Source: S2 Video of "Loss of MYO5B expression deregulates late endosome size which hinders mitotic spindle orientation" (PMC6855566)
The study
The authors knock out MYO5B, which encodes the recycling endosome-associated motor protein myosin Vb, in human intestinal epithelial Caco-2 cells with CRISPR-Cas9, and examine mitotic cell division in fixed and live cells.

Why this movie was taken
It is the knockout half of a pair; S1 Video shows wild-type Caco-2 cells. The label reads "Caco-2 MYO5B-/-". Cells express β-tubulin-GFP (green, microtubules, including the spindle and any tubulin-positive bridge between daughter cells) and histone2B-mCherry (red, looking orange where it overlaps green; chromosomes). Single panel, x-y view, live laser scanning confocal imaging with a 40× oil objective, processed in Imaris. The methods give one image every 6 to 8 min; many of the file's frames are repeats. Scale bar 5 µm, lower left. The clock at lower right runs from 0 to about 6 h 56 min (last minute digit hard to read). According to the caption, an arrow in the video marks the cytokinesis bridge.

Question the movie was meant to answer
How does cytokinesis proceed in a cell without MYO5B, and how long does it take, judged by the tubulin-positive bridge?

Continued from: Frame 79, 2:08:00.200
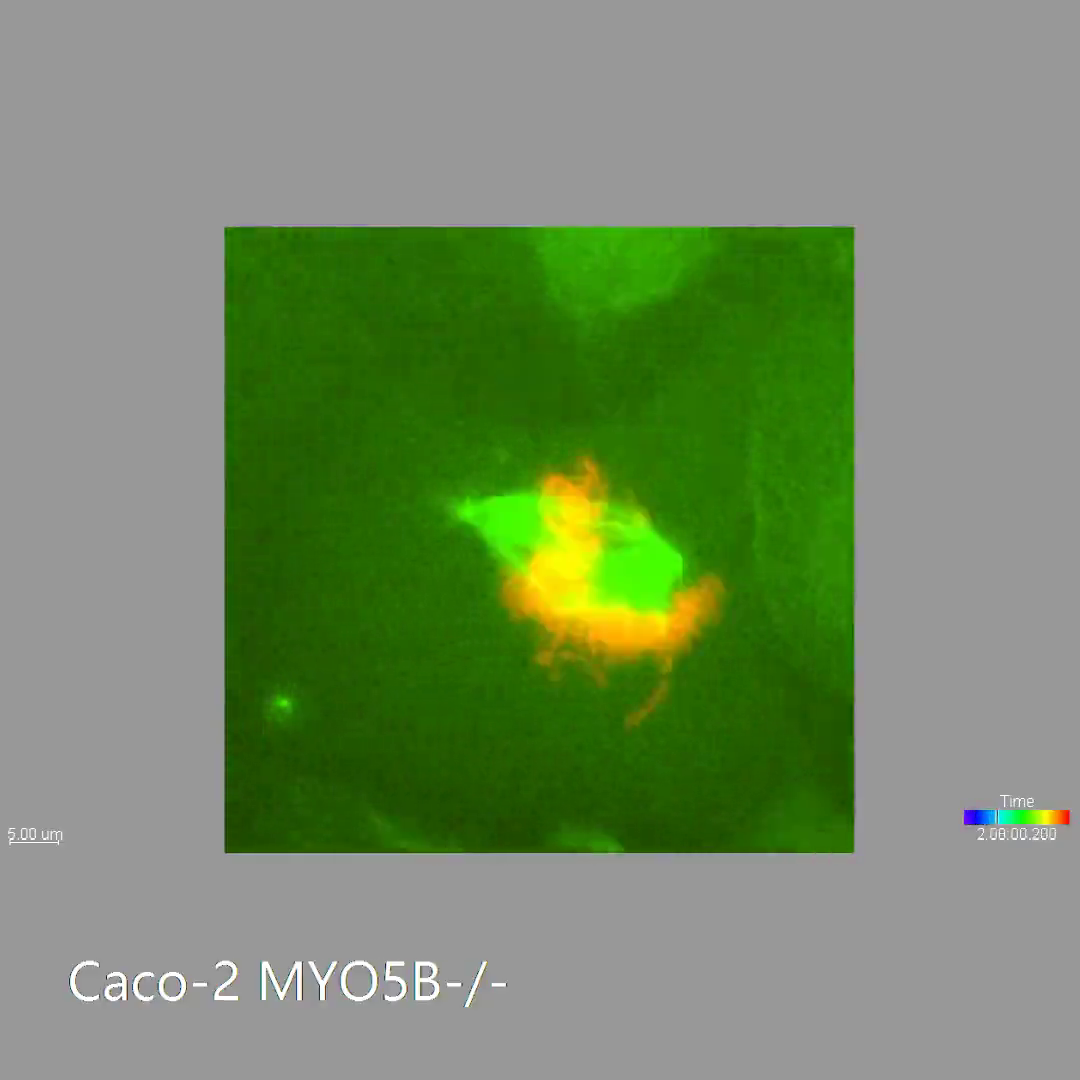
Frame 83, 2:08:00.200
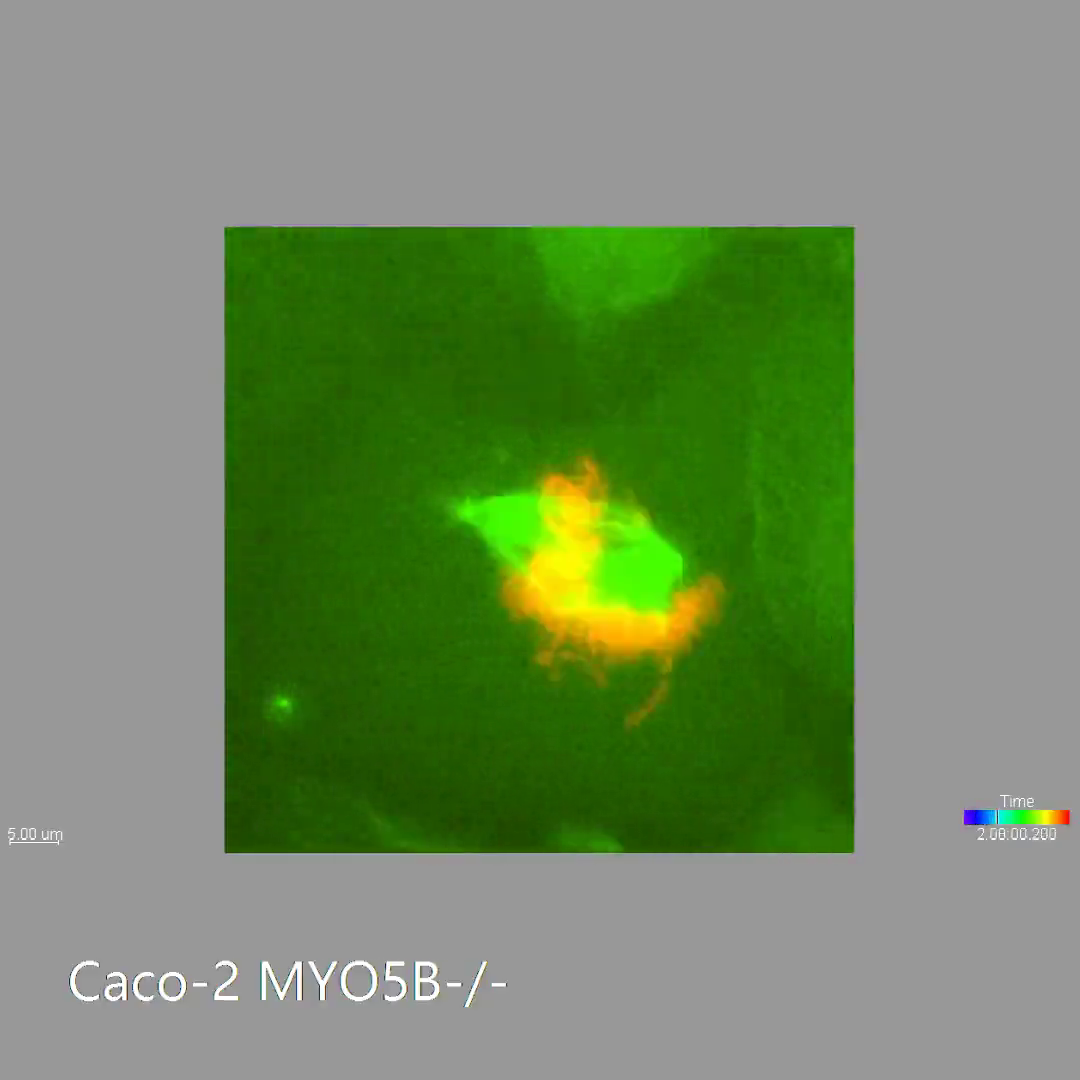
The cell is still in prometaphase, and no biological time has passed: the clock again reads 2:08:00.200, so this is the same time point repeated. The bipolar tubulin-GFP spindle, the chromosomes banded across its middle, and those still curled along its lower flank toward the right pole are all unchanged. The apparent pause is therefore no evidence that chromosome congression stalls, or that the spindle checkpoint is holding this cell, when myosin Vb is missing.

The next new time point can test whether the off-centre chromosomes are simply late. If kinetochore capture and transport along microtubules are working, the flank chromosomes and the trailing arm should join the central band. If they stay near the right pole over several time points, that would suggest faulty attachment or a spindle tilted out of this plane.

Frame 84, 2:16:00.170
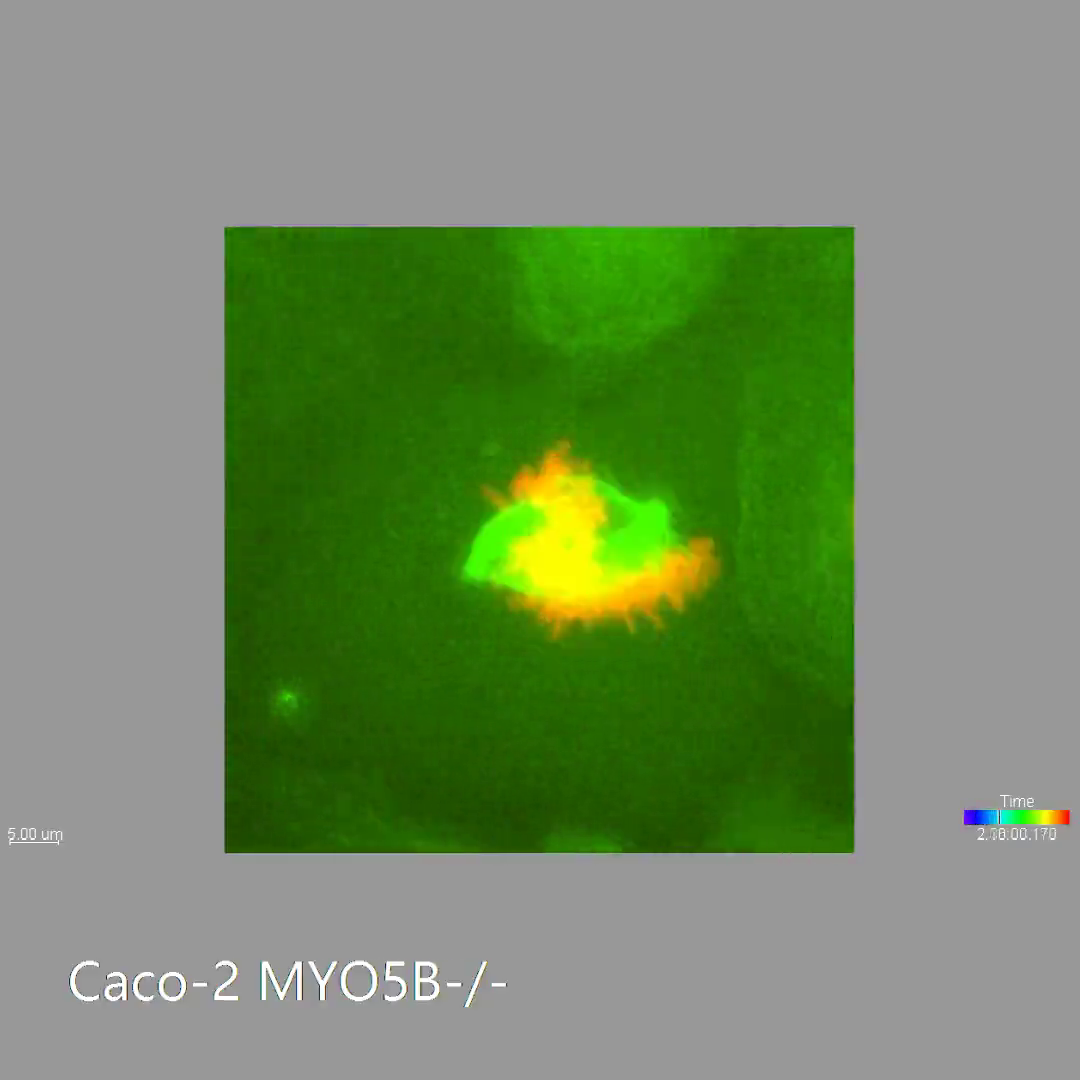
The cell remains in prometaphase, with congression progressing but unfinished, while the spindle turns within the cell. The poles have swung by roughly 35 to 40° in 8 minutes, so the right pole now lies higher than the left. The nearby midbody-like body barely moved, so this is real spindle rotation rather than stage drift. Cortical dynein pulling on astral microtubules is a probable cause, although uneven chromosome attachments could also turn it. Pole spacing is slightly shorter, about 20 µm, which could mean some tilt out of this plane.

More H2B-mCherry chromatin now sits in a broad central mass, and the long trailing arm is no longer visible, consistent with kinetochore capture and transport. Yet a curved arc of chromosomes still reaches past the right pole, its short arms pointing outward, perhaps pushed by chromokinesins. Those chromosomes may simply be late; one new time point cannot show faulty attachment or a myosin Vb effect. No anaphase or furrow is visible.

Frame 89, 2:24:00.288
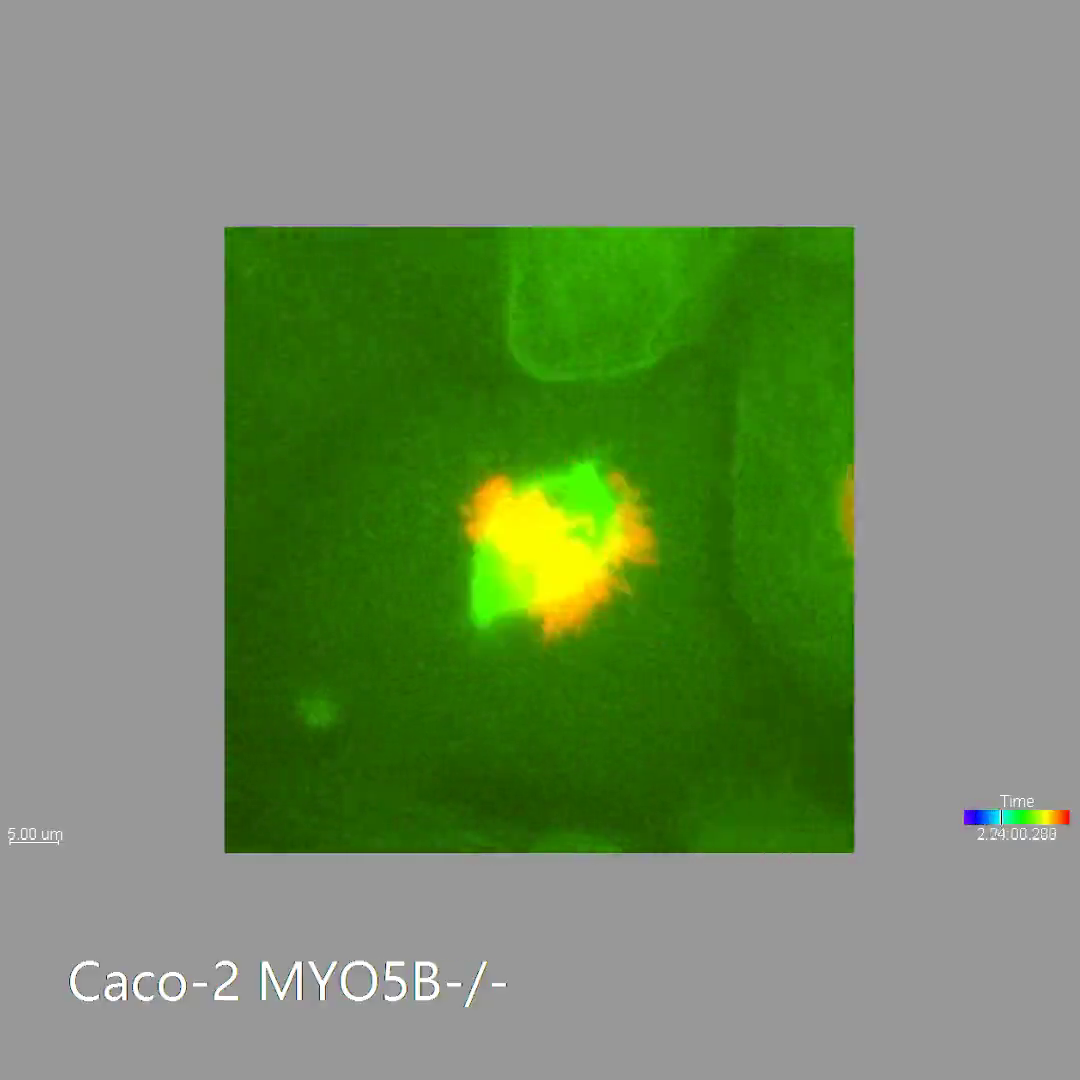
The cell is in late prometaphase and close to metaphase alignment, with a few chromosomes still flanking the upper-right pole. Most H2B-mCherry chromatin now forms a thick plate across the spindle, and the long arc that reached past this pole has shortened into a cluster curled beside it. This favours slow congression over a lasting block, probably with CENP-E carrying chromosomes along spindle microtubules to the plate, although tilt out of this plane could also shorten the arc. Any unattached kinetochores would keep the checkpoint active, which fits the absence of anaphase.

The spindle has turned almost another 40°, about 75° in 16 minutes, and its poles are now about 19 µm apart. Neighbouring cells did not rotate with it, so cortical dynein pulling on astral microtubules remains a likely cause. Neighbour outlines sharpened while the midbody-like body blurred, so a focal change may exaggerate some shape differences.

Sixteen minutes after the spindle first appeared, nothing shows a clear delay from losing myosin Vb, and cytokinesis has not begun.

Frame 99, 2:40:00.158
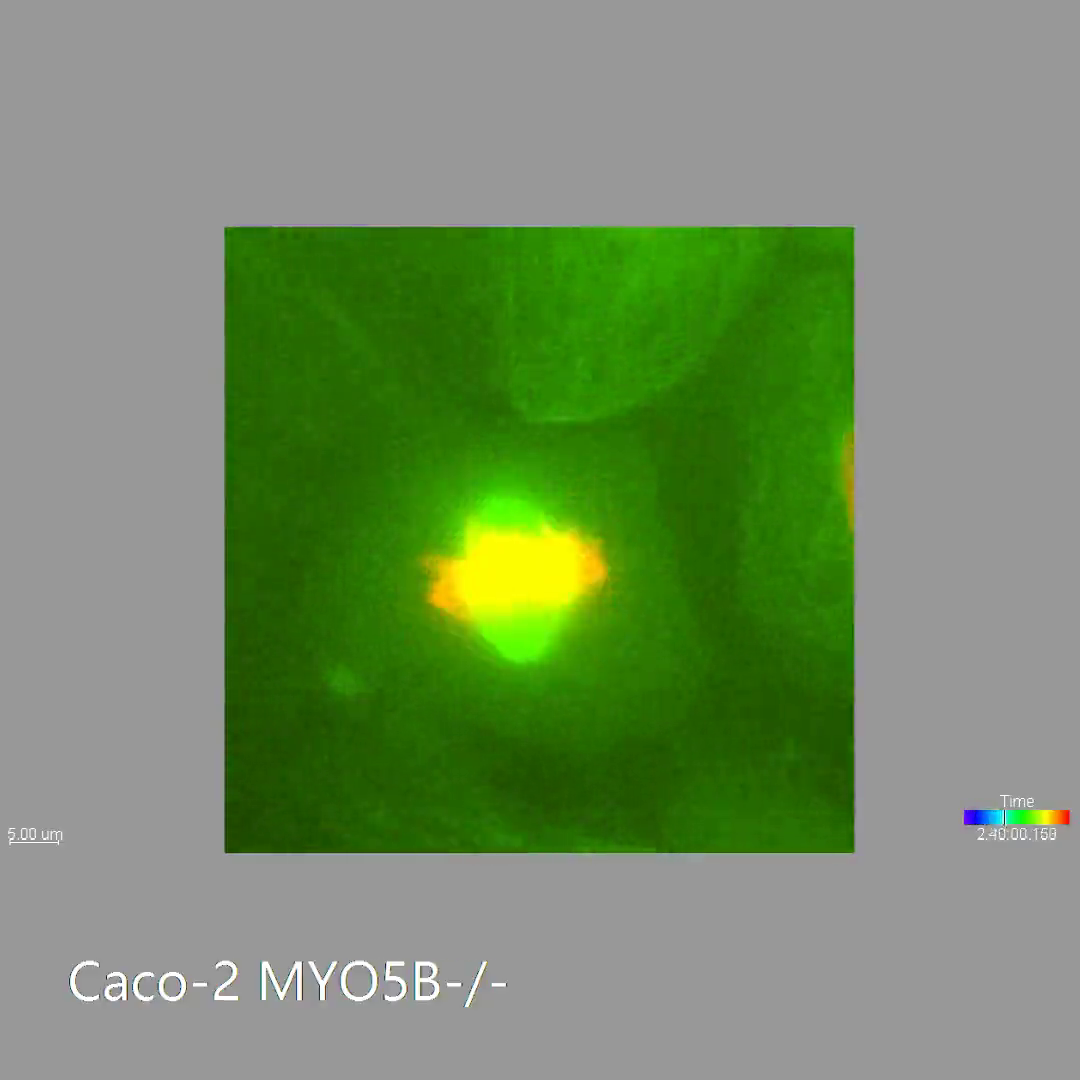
The cell has essentially reached metaphase, as congression finishes without myosin Vb. At 2:32 some H2B-mCherry chromosomes still curled beside one pole. By 2:40 they had joined a plate about 18 to 19 µm long across the spindle, supporting the earlier reading of slow congression rather than a lasting block. Kinetochore transport and balanced pulling by sister fibres probably hold them there. Bright overlap with tubulin-GFP could still hide a stray chromosome.

The spindle turned about another 35° by 2:32, then only about 10° more. It may be settling as cortical dynein forces on the two asters balance, but one slower step cannot show that it has found a stable axis. The poles are now about 16 µm apart, down from 19, which fits tension from biorientation, although tilt would also shorten the view.

A rounded cytoplasmic border is now faintly visible, consistent with mitotic rounding, though focus has shifted. The sisters remain together, with no furrow, 32 minutes after the spindle first appeared; checkpoint silencing should come next.

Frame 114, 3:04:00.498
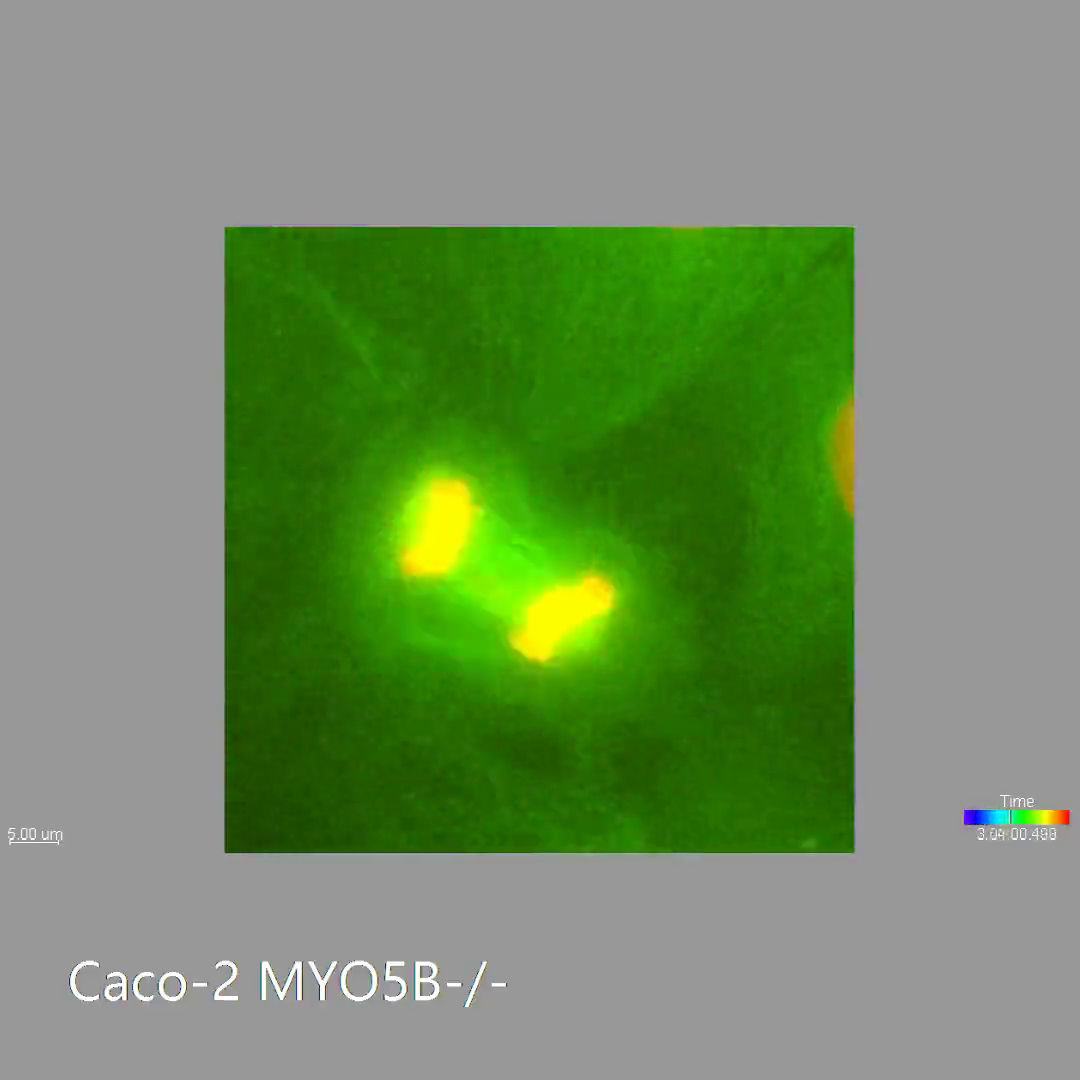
The cell has passed the spindle checkpoint and is in late anaphase, perhaps early telophase. At 2:56 its plate was narrower and tidier, but the sisters were still together. By 3:04 two compact H2B-mCherry masses lie about 15 µm apart, so separase probably cut cohesin within those 8 minutes, roughly 50 minutes after the spindle first appeared. Kinetochore-fibre shortening and spindle elongation probably drove them apart. No obvious lagging chromosome or chromatin bridge remains.

Tubulin-GFP has shifted from dense half-spindles to fibres between the masses, consistent with a midzone bundled by PRC1 and KIF4A. In other cells, centralspindlin there helps activate RhoA for furrowing. The tubulin outline narrows inward on the upper side, which may be early, one-sided ingression, but the membrane is unlabelled. No compact bridge exists yet.

The spindle kept turning about 45° in the same direction since 2:40, about 15° every 8 minutes, so the slower turning at 2:40 was not a settled axis. Segregation thus proceeds without myosin Vb; the cytokinesis test begins now.

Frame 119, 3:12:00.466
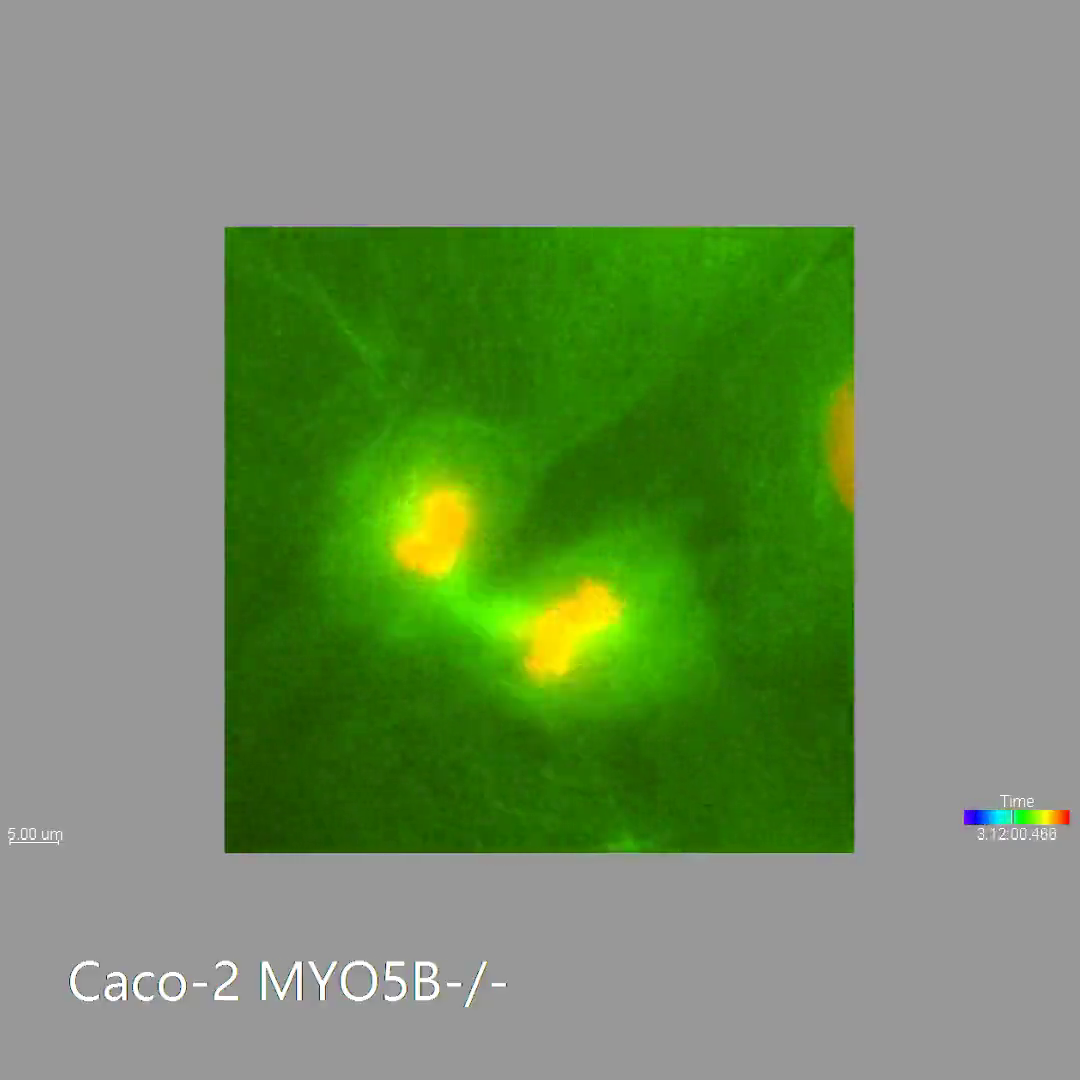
The cell is now in telophase, and its cleavage furrow has cut deeply between the daughters without myosin Vb. Within 8 minutes the broad midzone between the chromosome masses has been gathered into a bent tubulin-GFP bundle roughly 3 to 4 µm wide. An actomyosin ring probably compressed it, although the ring itself is unlabelled.

A deep, tubulin-poor cleft now enters from the upper side, supporting the earlier suggestion of one-sided ingression. The bundle is displaced toward the lower side, where the indentation is shallower. Asymmetric furrowing is common in epithelia, so this alone does not indicate a defect.

The H2B-mCherry masses have moved about 2 µm farther apart, to about 17 µm, and remain compact. Tubulin overlapping them has dropped while each daughter's cytoplasm has brightened, consistent with spindle microtubules disassembling and new arrays beginning.

This is a nascent bridge, with no distinct midbody yet. It gives 3:12 as an approximate start for timing; early furrowing therefore works, but bridge stability and abscission remain untested.

